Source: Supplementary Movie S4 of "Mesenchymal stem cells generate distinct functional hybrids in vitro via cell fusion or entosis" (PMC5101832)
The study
The authors mix mouse mesenchymal stem cells (MSCs) with mouse embryonic stem cells (ESCs), sort the cells that carry both labels, and ask how the two cell types interact and what becomes of them.

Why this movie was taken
To follow live double-positive (eGFP+/mRFP+) cells sorted by flow cytometry from the co-culture (45 min mixed in suspension, then about 6 h plated). No drug or knockdown is mentioned. MSCs express histone H2B-eGFP (green, chromatin); ESCs express H2B-mRFP (red, chromatin). There is no membrane marker. Left panel: transmitted light (DIC) with both colours overlaid; right panel: the two colours alone. One frame every 3 min; printed clock (hh:mm) from 00:00 to 11:39. Cells are on gelatin at 37 °C and 5% CO2. No scale bar.

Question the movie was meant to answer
In a sorted double-positive cell, how are the red- and green-labelled parts arranged, and does their arrangement or labelling change over time?

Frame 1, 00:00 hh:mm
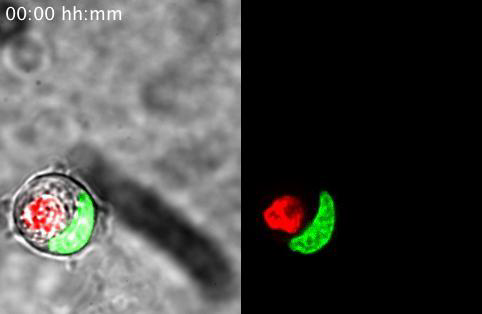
A mesenchymal stem cell appears to be holding an embryonic stem cell inside it. H2B tags mark chromatin, so each nucleus reports its origin: H2B-eGFP for the MSC, H2B-mRFP for the ESC. MSCs are normally adherent, spreading cells with smooth oval nuclei, whereas ESCs are smaller and grow in tight colonies. A cell can score double-positive because the two cells fused, because one engulfed or was invaded by the other, or because they stuck together as a doublet. Fusion should place both nuclei in a shared cytoplasm and could eventually mix their histones. Internalisation should keep the inner cell as a separate body, which may persist, escape or be degraded.

Here the MSC is still rounded, with small protrusions at its edge, as expected soon after sorting. Its nucleus is bent into a crescent against the cell margin, its concave face fitted around a round, granular body that contains the ESC chromatin. That deformation suggests a stiff inclusion pressing on the host nucleus, as in other cell-in-cell structures, and argues against a simple doublet. The two histone labels remain separate, so the chromatin has not mixed. The ESC chromatin is compact and uneven, possibly an early sign of stress, but one frame cannot establish death. Without a membrane marker, full enclosure remains an inference.

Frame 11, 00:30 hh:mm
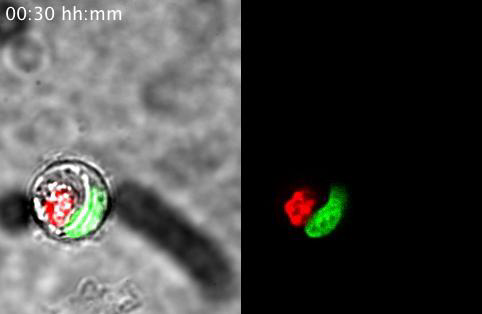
The MSC and ESC remain paired for this half hour, with their chromatin still in two distinct bodies: neither H2B label appears in the other nucleus, so there is no sign of histone exchange. The MSC has not spread. It stays round and shifts slightly, with its edge protrusions changing, which suggests active cortical actin but weak adhesion.

Its nucleus shortens from a crescent to a nearly straight oval by about 00:15–00:24, then curves and lengthens slightly again. One end blurs, so the pair is probably tilting or rolling through the focal plane. A change in pressure from the inclusion is also possible, but the nuclear shape alone is now weaker evidence for a persistently stiff load. A curved boundary beside the MSC nucleus still fits an enclosed ESC.

The ESC chromatin occupies a smaller, more lobed area with dark gaps. This could be early condensation in a stressed cell, although tilt could contribute; the chromatin has not broken into separate fragments, so death is not established.

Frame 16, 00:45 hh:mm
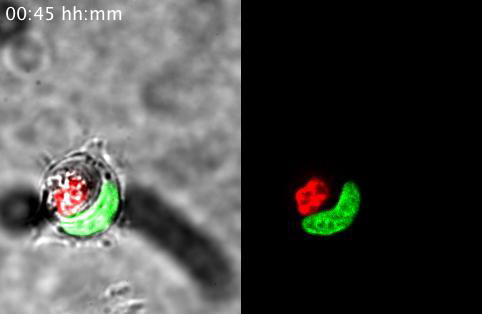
The MSC is starting to attach and spread while still carrying the ESC. Until about 00:39 it makes only short protrusions around a round body. By 00:42 it has pushed out a pointed protrusion on one side and a thin, ruffled sheet at the opposite edge, and both persist at 00:45. This probably reflects actin polymerisation and new adhesions to the gelatin, and it shows that the host remains active.

The MSC nucleus lengthens and bends progressively into a deep crescent around the ESC body. Its formerly blurred end is now sharp, so the earlier straightening was probably largely tilt. Host flattening may also be pressing the nucleus harder against the inclusion. The continuous curved boundary between them strengthens the case for internalisation, though without a membrane marker it does not prove it.

The ESC chromatin stays compact and lobed without fragmenting, and the two H2B labels remain separate. Nothing here indicates nuclear fusion or completed ESC death.

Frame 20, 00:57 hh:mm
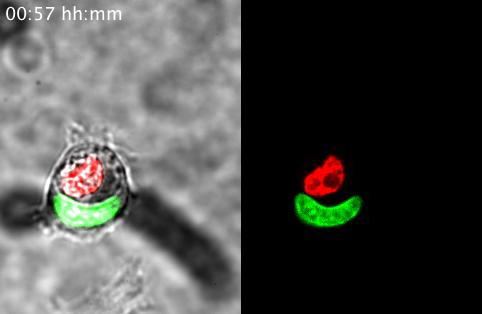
The MSC nucleus turns by about 40 degrees, mostly between 00:48 and 00:54, and swings by about 50 degrees around the ESC until it forms a cup beneath it. Its close fit is kept, so it seems to slide over the ESC body inside one host, perhaps driven by actin flow or dynein-pulled microtubules. The ESC chromatin's own long axis turns only about 10 degrees, so the pair does not clearly rotate as one rigid unit, although the chromatin changes outline and tilt could hide a larger turn. The host's edge protrusions do not follow the turn, but they renew quickly, so rolling of the whole cell remains possible.

By 00:57 the host flares along its flanks and ruffles at opposite ends, which suggests continued spreading. Granular, unlabelled material fills part of the nuclear hollow, probably ESC cytoplasm, with the ESC nucleus off-centre within it.

The ESC chromatin now shows a sharper, elongated outline around one large, round H2B-poor region. This may be a nucleolus coming into focus, so the earlier dark gaps are weaker evidence for condensation than I suggested; a vacuole or indentation could look similar. The labels remain separate, with no fragmentation.

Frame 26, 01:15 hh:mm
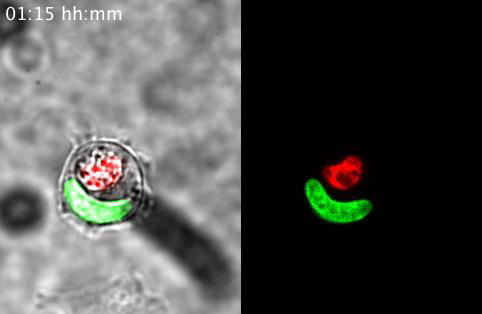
The MSC loses its early foothold and rounds up again. Its flanks stay flared through 01:12, with a tapered extension lengthening on one side around 01:03. By 01:15 that extension has gone, and the cell has shifted away from that side with a nearly circular outline and only short protrusions. This abrupt withdrawal suggests that new adhesions let go and actomyosin tension pulled the edge in, so the spreading I described earlier was not yet stable. The bulky ESC may hinder flattening, but that is a guess.

The MSC nucleus turns gradually by roughly 20 degrees from about 01:03, before the host rounds up, which favours some internal movement over simple whole-cell rolling. It ends as a slimmer crescent still wrapped around the ESC body.

The ESC chromatin occupies a somewhat smaller area, from compaction or tilt. Its large, round H2B-poor region persists in every frame, supporting a stable structure such as a nucleolus, though a vacuole remains possible. The labels stay separate, without fragmentation.

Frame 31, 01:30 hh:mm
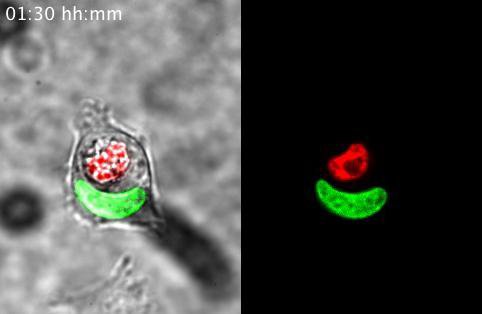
The MSC starts spreading again within minutes of rounding up, so the earlier collapse was a brief loss of grip rather than failing health. A thin protrusion appears beyond the ESC by 01:18 and widens into a ruffled lobe by 01:30, while the opposite edge, behind the MSC nucleus, broadens and gains corners, mostly after 01:24. Another protrusion beside the MSC nucleus at 01:21 is gone by 01:24. This probably reflects actin-driven edges being tested against the gelatin, with only some adhesions holding. The quick recovery weakens my guess that the ESC's bulk prevents flattening.

The MSC nucleus turns gradually by roughly 10–15 degrees, and the ESC chromatin tilts the same way, so the two remain mechanically coupled. The nucleus becomes slightly thicker at its centre but still cups the ESC, perhaps as host tension redistributes.

The ESC chromatin keeps its lobed outline and large H2B-poor region without clear further shrinkage, arguing against rapid condensation. The labels remain separate.

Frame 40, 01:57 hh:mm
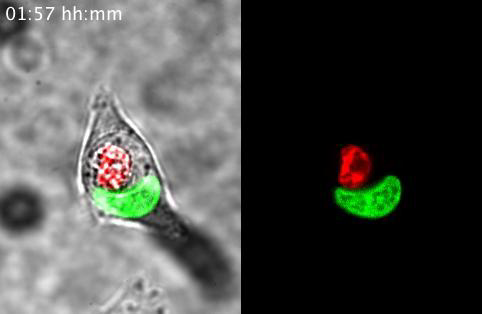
The MSC is polarising, changing from a broadly spread cell into a tapered, spindle-like one while still carrying the ESC. Its blunt, ruffled lobe beyond the ESC draws out into a smooth point by 01:54–01:57. A side protrusion behind the MSC nucleus, present at 01:42–01:48, is reduced to a corner by 01:54 and withdrawn by 01:57, while granular cytoplasm extends from the neighbouring corner. Adhesions probably now hold at opposite ends, with actomyosin tension straightening the flanks between them.

Mostly after 01:42, the MSC nucleus turns by roughly 15–20 degrees and becomes shorter and thicker. The ESC chromatin turns the same way but by about 50 degrees, until it nearly touches one horn of the crescent. The two nuclei are therefore only loosely coupled: the ESC nucleus can probably rotate within its own body as the host reshapes, though tilt could contribute.

The ESC chromatin keeps its H2B-poor region and does not fragment. Close contact has brought no visible mixing of the histone labels, so nuclear fusion remains unsupported.

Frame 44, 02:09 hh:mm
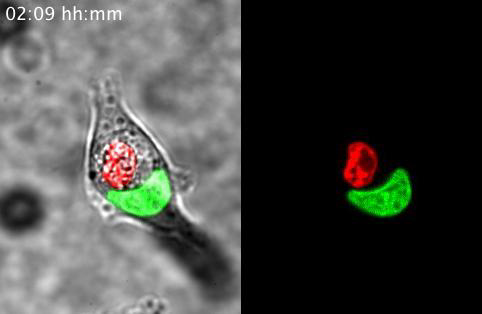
The MSC keeps its spindle-like shape but stays active at both ends. The tip beyond the ESC, narrow through 02:06, lengthens and broadens into a blunt, ruffled end by 02:09, so its smooth point was not a settled tail. Small protrusions return at the corner behind the MSC nucleus from 02:00, and another bulges from the flank beside it by 02:09. Several round vesicles are also visible in the tip and neck by then. They may be macropinosomes from the ruffling, though vesicles could also have moved into focus.

The MSC nucleus becomes more asymmetric, with one horn rising and tapering, probably as tension in the host shifts around the ESC body. A narrow gap opens between the two chromatin masses, mostly by 02:09, so their earlier near-contact was temporary and, with no label exchange, gives no support for nuclear fusion. The ESC chromatin keeps its large H2B-poor region. Its outline looks sharper at 02:09, but a focus change could explain that, and it has not fragmented.

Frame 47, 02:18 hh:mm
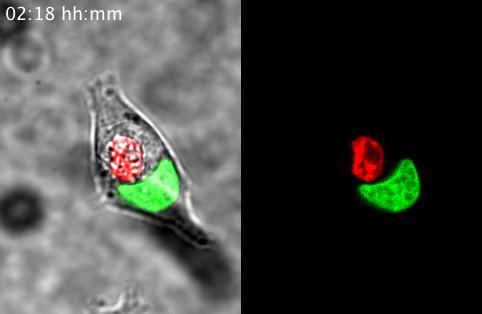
The MSC is consolidating into a two-ended spindle, stretching its second pole while the pole beyond the ESC keeps its small ruffles. The flank protrusion present at 02:09 is gone by 02:12, and the corner behind the MSC nucleus smooths by 02:18. Between them, the cytoplasm narrows into a longer process ending in a distinct tip, probably because adhesion there lets the host build tension along one axis. The process overlaps an out-of-focus dark body, so its exact growth is uncertain.

Both nuclei shift together toward the opposite flank, mostly by 02:15, as the MSC nucleus becomes deeper and more triangular with a tapering horn. The host is probably re-centring its contents as its outline changes. A curved boundary still surrounds the granular ESC body, with host cytoplasm beyond it, further supporting internalisation.

Most vesicles in the neck are no longer visible by 02:12, through trafficking or focus change. The ESC chromatin keeps its H2B-poor region, and the labels remain separate.

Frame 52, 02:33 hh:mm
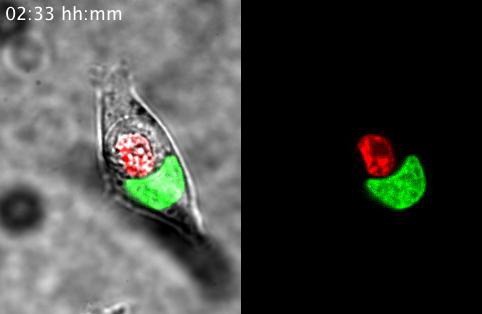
The MSC keeps its spindle axis while the ESC inside it becomes easier to recognise as a separate body. A thin, nearly circular boundary sharpens around the ESC's granular cytoplasm by 02:30–02:33, with MSC cytoplasm beyond it and the MSC nucleus fitted against its other side. This fits an ESC held in a host vacuole and is the clearest support yet for internalisation over fusion, although a focus change probably helped reveal the rim.

The MSC extends its ruffled pole beyond the ESC and smooths the corner behind its own nucleus, probably as tension draws its flanks inward. The opposite process stays out over the dark body: its tip loses its single point from 02:21, spreads into a granular, ruffled end around 02:24–02:30 and is narrower again at 02:33. That pole is therefore present but still remodelling, so "consolidating" was too strong. Small vesicles reappear in the neck around 02:27–02:30, which suggests trafficking or focus change.

The ESC chromatin turns by about 20 degrees, mostly by 02:27, while the MSC nucleus hardly turns, so the ESC nucleus again moves inside its own body. It lies close to the MSC nucleus and keeps its H2B-poor region, with neither fragmentation nor label exchange.

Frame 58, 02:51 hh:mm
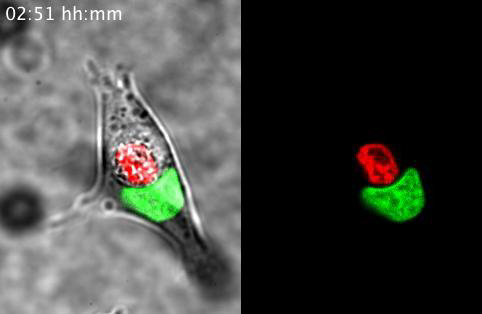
The MSC changes from a two-ended spindle to a three-pointed cell by opening a new adhesive front at the corner behind its nucleus. That corner stays blunt until 02:45, a faint spread sheet appears by 02:48, and by 02:51 it has become a long, thin process with concave edges. Such speed suggests an actin-driven sheet that found grip and was then narrowed by contractile tension between adhesions. The process over the dark body keeps its granular cytoplasm, so that pole persists.

Both nuclei move together away from the ruffled pole after 02:39, and most of that shift comes between 02:45 and 02:51, as the new process opens. They also edge toward its side of the cell, and the MSC nucleus, which had narrowed, broadens slightly. Tension from the new foothold may be pulling on the cell's contents. A round vesicle becomes distinct near the corner from about 02:42, and others persist in the neck, consistent with macropinocytosis.

The ESC's outer rim fades, probably through focus, while a curved boundary remains beside the MSC nucleus. The ESC chromatin looks more patchy but keeps its H2B-poor region, without fragmentation or label exchange.

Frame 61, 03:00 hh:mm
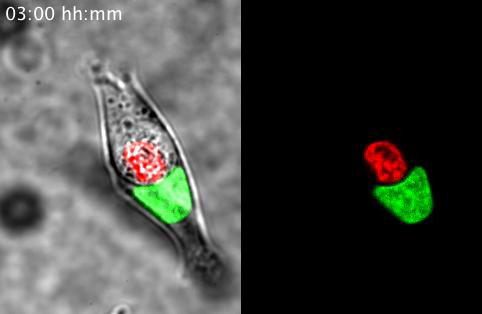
The MSC loses its third foothold and returns to a two-ended spindle. The long side process is gone by 02:54, leaving a smooth, bulging flank, and the vesicle at its base is no longer visible. Withdrawal within one 3-min interval suggests that the adhesion released and actomyosin tension recoiled the process, so calling it an adhesive front overstated its grip. A blurred shadow beside that flank could be membrane lifted out of focus, but its identity is unclear.

Both nuclei shift away from the lost process, most clearly by 02:54, and the MSC nucleus narrows into a wedge pointing toward the opposite pole. The host's contents are probably being squeezed between its tightened flanks, with the ESC body still seated in the nuclear cup. Vesicles gather in the neck, one close to the ESC by 03:00, but no fusion with its compartment is visible.

The ESC chromatin keeps its H2B-poor region, with neither fragmentation nor label exchange.

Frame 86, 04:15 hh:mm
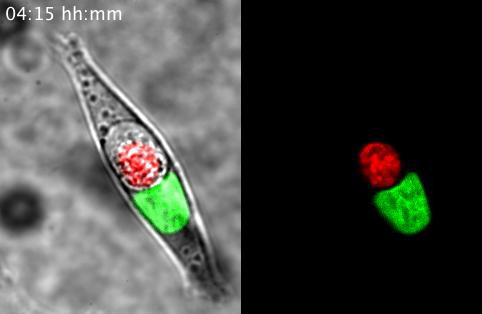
The MSC is stabilising as a longer, two-ended spindle, with the ESC held in its widest part. The pole beyond the ESC is forked until 03:36, but by 03:51 its shorter branch is gone and the other has become a slender process. The opposite process is also clearer, with vesicles inside. Adhesion at both ends probably lets tension draw the flanks straight. The MSC nucleus lengthens along the same axis, which suggests squeezing from the sides, while still capping the ESC body.

A nearly complete oval boundary around the ESC persists from about 03:36, enclosing granular cytoplasm with the ESC nucleus at the end nearest the MSC nucleus. Its persistence strengthens the case for internalisation in a vacuole, although focus contributes.

The ESC nucleus changes from bean-shaped to rounder, and its large H2B-poor region is no longer distinct by about 03:36. Rotation or tilt could explain this, so the region was less constant than I suggested, and a surface indentation becomes more plausible. There is no fragmentation, progressive shrinkage or label exchange.

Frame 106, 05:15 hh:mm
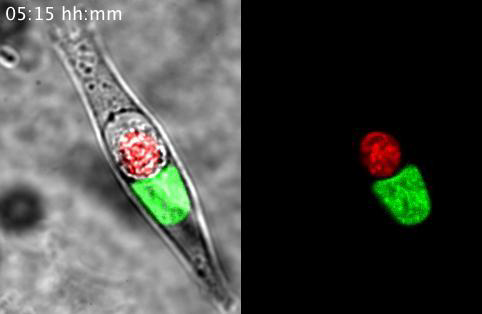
The MSC is becoming more asymmetric along its spindle axis, which suggests early front–rear polarity with the ESC-side pole as the front. The process beyond the ESC widens and lengthens, most clearly by 05:06–05:15, while the opposite pole loses its splayed end by 04:24–04:36 and draws out into a slender point. Actin-driven spreading probably dominates at the first pole and contractile tension at the second, but that rear tip has not retracted, so this is stretching rather than established migration.

Both nuclei creep together toward the broader pole, fastest after 05:06, with the MSC nucleus still capping the ESC body. Vesicles reshuffle in both processes, and dark material gathers at the ESC compartment's far edge by 05:15. This could be host vesicles docking, but no delivery into the compartment is visible.

The ESC keeps its oval boundary and rounded nucleus, without shrinkage, fragmentation or label exchange. An hour of stability argues against rapid degradation and offers no support for nuclear fusion.

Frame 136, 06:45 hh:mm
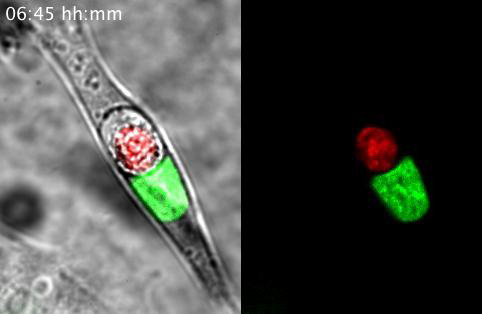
The MSC settles into a stable, tensioned spindle, with the ESC still held as a separate body. Both nuclei creep only slightly further toward the broader pole over 90 min, and the opposite process stays stretched, so the front–rear polarity I proposed has not become clear migration. Beside the ESC, the MSC's flank makes a small protrusion, most obvious at 06:00 and gone by 06:45, probably a brief actin outgrowth that found no lasting grip.

Vesicles keep rearranging in the broader process, including larger rimmed ones by 06:45. Dark material stays near one shoulder of the ESC compartment; this may be a docked vesicle or lysosome, but nothing visibly enters.

The ESC keeps its oval boundary and rounded nucleus without fragmenting. Its H2B-mRFP looks somewhat dimmer and less even, which could mean early histone loss, though bleaching or focus is as likely. No label exchange is visible. A neighbouring cell with very faint eGFP, probably another MSC, moves into view nearby.

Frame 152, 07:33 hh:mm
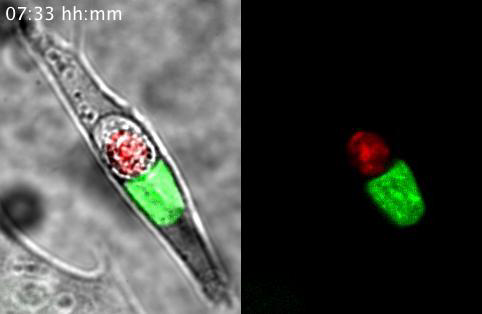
The MSC loses breadth at the pole beyond the ESC, which weakens my earlier reading of that pole as a front. Its wide process has a splayed end around 07:00, narrows to a shoulder by 07:18 and becomes a tapered point by 07:33. A fine strand remains at the shoulder, probably a retraction fibre still attached where the edge withdrew. At the opposite pole, the tip pulls back slightly and ends bluntly, so contraction now seems to outweigh spreading at both ends. The flank beside the ESC makes small protrusions again, clearest at 07:18 and smoothed by 07:24, without lasting grip.

Vesicles keep gathering at one shoulder of the ESC compartment, but their appearance changes from dark to rimmed, so they are probably exchanging or shifting focus rather than forming one docked lysosome. None visibly enters.

The ESC loses H2B-mRFP faster: its total signal falls by about a fifth in 48 min and becomes patchier, while the MSC's H2B-eGFP stays steady. Histone loss or turnover could do this, but red-specific bleaching is as plausible; the ESC's outline does not blur, which argues against a simple focus shift. The compartment keeps its oval boundary, both nuclei shift together only slightly, and there is no fragmentation or label exchange. The neighbouring cell extends a curved edge nearby without contacting the host.

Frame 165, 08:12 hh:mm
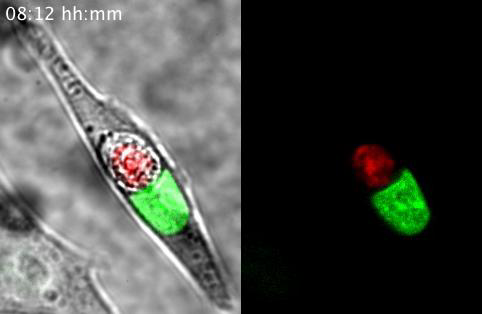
The ESC's compartment begins to shrink while the MSC draws in the process beyond it. From soon after 07:30, the boundary's far side moves steadily toward the ESC nucleus, shortening the distance from nuclear centre to rim by about 10 per cent by 08:12. The unlabelled cap between them, probably ESC cytoplasm, is thinning, perhaps through water loss or early digestion. The ESC's H2B-mRFP stops falling at about 07:50, at roughly half its 04:15 level, so the two changes are not in step.

The host's process narrows into a thin stalk, its fine strand is gone by 07:45, and vesicles line up in single file inside it, probably because edge adhesions are releasing while actomyosin tension pulls the flanks in. Both nuclei move together toward the other pole, mostly after 08:00, reversing their earlier creep. The process there looks fuller, but its tip advances little, so this is not yet migration.

Small, dark vesicles gather against the ESC compartment's far edge from about 07:54 and form a short chain by 08:12. Host lysosomes or other endosomes are plausible, but without a marker neither their identity nor delivery is established.

The ESC nucleus stays rounded, with no fragmentation or label exchange. The neighbouring cell's curved edge withdraws and reshapes without touching the host.

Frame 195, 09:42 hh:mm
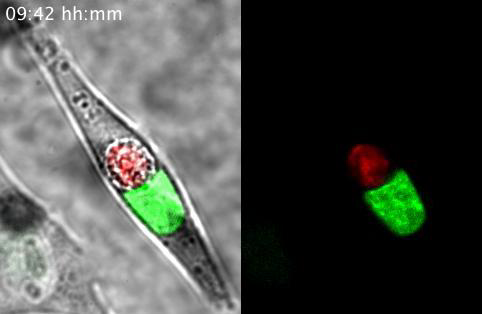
The ESC's compartment keeps closing in around its nucleus, at a steady pace. The granular margin, probably ESC cytoplasm, that separates the chromatin from the boundary's far side is thin by 08:57 and almost gone by 09:42, leaving a smaller, rounder, close-fitting boundary. The distance from nuclear centre to far rim falls by about another 30 per cent, while the H2B-mRFP area and total signal hardly change, so the loss is outside the nucleus. Such smooth movement over more than an hour is hard to explain by focus alone. The ESC is probably losing water or cytoplasm, possibly as early degradation; in other cell-in-cell systems, a PIKfyve-dependent pathway shrinks the vacuole as the host digests a dead inner cell [PMC7822940]. Here the chromatin neither condenses nor fragments, so death is not established.

The vesicles at the compartment's shoulder round up, separate from it by 08:57 and travel in the neck toward the MSC's ESC-side pole by 09:42, probably on microtubules. This weakens my earlier suggestion of stable docking, although brief exchange before departure cannot be excluded.

The MSC stays anchored as a spindle. Its flank smooths and the process beyond the ESC fills out, so the withdrawal has stopped. The MSC nucleus still cups the ESC, and no label is exchanged. The neighbouring cell probes and withdraws without contact.

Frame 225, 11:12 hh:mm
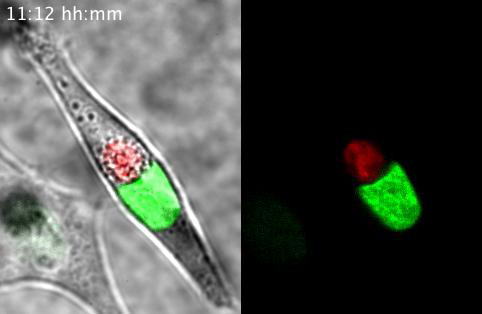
The neighbouring cell, probably another MSC, now reaches toward the host but does not stay joined to it. It spreads an actin-driven sheet after 09:42, and by 10:27 a pointed corner appears to meet the host's flank beside the junction of the two nuclei. The corner remains close through 10:57, then pulls back and leaves a gap by 11:12. Without a membrane marker, true adhesion is uncertain, but the host's flank is not tugged out of line.

The ESC's compartment stays close-fitting and shrinks little further, so its earlier contraction has slowed. Its rim becomes more broken and granular by 11:12, perhaps as contents degrade, though focus could do this. H2B-mRFP persists without condensation, fragmentation or exchange with the MSC nucleus, which still cups it.

The vesicles linger in the neck and spread apart instead of continuing outward, so sustained transport to the pole was too strong a reading. The host's ESC-side tip flares, probably from renewed spreading, while the spindle stays anchored.

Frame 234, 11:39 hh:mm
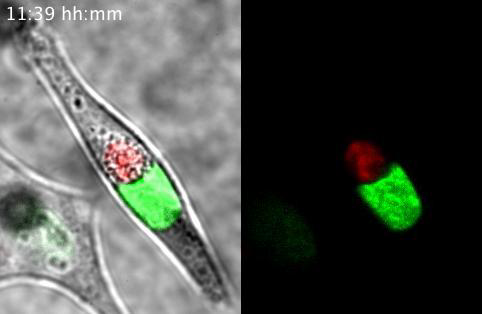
The MSC keeps the ESC as a separate, enclosed body to the end of the movie. The MSC nucleus still cups the ESC nucleus, both stay in place, and neither histone label appears in the other. Over more than 11 h this favours internalisation over nuclear fusion, though enclosure remains inferred. The ESC's H2B-mRFP fades again, losing about a sixth of its total signal in 27 min, while the MSC's H2B-eGFP changes little. The chromatin does not collapse or fragment, and no H2B-mRFP appears elsewhere in the host, so its contents are not visibly spreading into host vesicles. The granular rim persists without clear further collapse. Slow degradation is possible, but bleaching or a small focus change could cause the fading, and death is not shown.

Host vesicles move both ways. Some draw back toward the ESC by 11:21–11:30 and small ones cluster at its far edge by 11:39, while a darker, rimmed one sits further out in the neck. This fits bidirectional microtubule transport, possibly including endosomes or lysosomes. The small ones could be arriving or budding from the compartment; no delivery is visible.

The neighbour ruffles faintly toward the host around 11:18–11:24, and its sharp upper edge reaches nearer the host's flank by 11:39. The gap I described was therefore only a pause in probing; stable adhesion remains unproven.

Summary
The MSC carries an ESC inside it, most likely in a vacuole, while recovering its adherent shape. H2B-eGFP and H2B-mRFP mark each cell's chromatin and stay in separate nuclei throughout. At 00:00 the host is round, with its nucleus bent around the ESC body. It spreads at 00:42, collapses by 01:15 and spreads again by 01:30, probably as actin-driven edges find and lose grip on the gelatin. A third process at 02:51 is gone by 02:54. From about 04:15 the host is a two-ended spindle, stretched between its poles without clear migration. The two nuclei shift together, but until about 03:00 the ESC nucleus also turns on its own, by about 50 degrees from 01:30 to 01:57.

Two slow changes affect the ESC. Its H2B-mRFP falls by about half between 04:15 and 07:50, levels off, and drops again after 11:12, while the MSC's H2B-eGFP does not fall overall. Its compartment, steady until about 07:30, then closes in on the nucleus until about 10:00 and looks granular by 11:12–11:39. This fits slow degradation, but bleaching or focus could explain the dimming, and ESC death is not shown.

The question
The movie answers the arrangement clearly at the level of nuclei: one MSC nucleus cups one compact ESC nucleus, with no visible mixing of labels from 00:00 to 11:39. In a companion movie of fused cells from the same study, each label is readily visible in the other nucleus. The oval boundary around the ESC, visible at 02:33 and from 03:36 and still clear at 06:45, favours internalisation over fusion or a doublet, but enclosure is inferred without a membrane marker. Change over time is only partly answered. The host nucleus goes from crescent (00:00, 01:30) to capped wedge (02:51, 06:45, 11:39), the ESC compartment shrinks from about 07:30, and ESC H2B-mRFP ends at about 40 per cent of its 04:15 level. Dimming alone does not show death: in a companion internalisation movie one ESC dims by about as much without its chromatin collapsing, while another condenses within an hour into a small, bright mass. No such collapse occurs here, so the ESC's final fate remains open. This is a single cell.

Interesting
1. The ESC compartment tightens between about 07:30 and 10:00, mostly after the main fall in H2B-mRFP, while the chromatin area hardly changes. The ESC may lose cytoplasm or water before its nucleus breaks down; in other cell-in-cell systems, PIKfyve controls shrinkage of the vacuole [PMC7822940]. Confidence is high for the shrinkage, low for digestion. Z-stacks with LysoTracker, LAMP1 and a death dye, with or without bafilomycin or a PIKfyve inhibitor, would test this. RFP tolerates acid better than GFP [PMC11864615], so its persistence does not prove a living ESC.

2. The MSC nucleus remains indented for over 11 h while the host spreads and polarises, and its projected area grows by roughly 40 per cent between 01:30 and 11:39, probably by flattening. The ESC may be a lasting mechanical load that affects lamina or gene regulation. Confidence is high for the deformation, low for consequences. Lamin A/C and YAP imaging against hosts carrying similarly sized beads would test this.

3. Vesicles gather beside the ESC compartment, leave by 08:57 while it is shrinking, and partly return by 11:21–11:30. They could supply membrane or lysosomal enzymes, carry material away, or be unrelated macropinosomes; none visibly carries H2B-mRFP. Confidence is low. Rab5, Rab7 and LAMP1 reporters, dextran uptake and nocodazole would distinguish these.

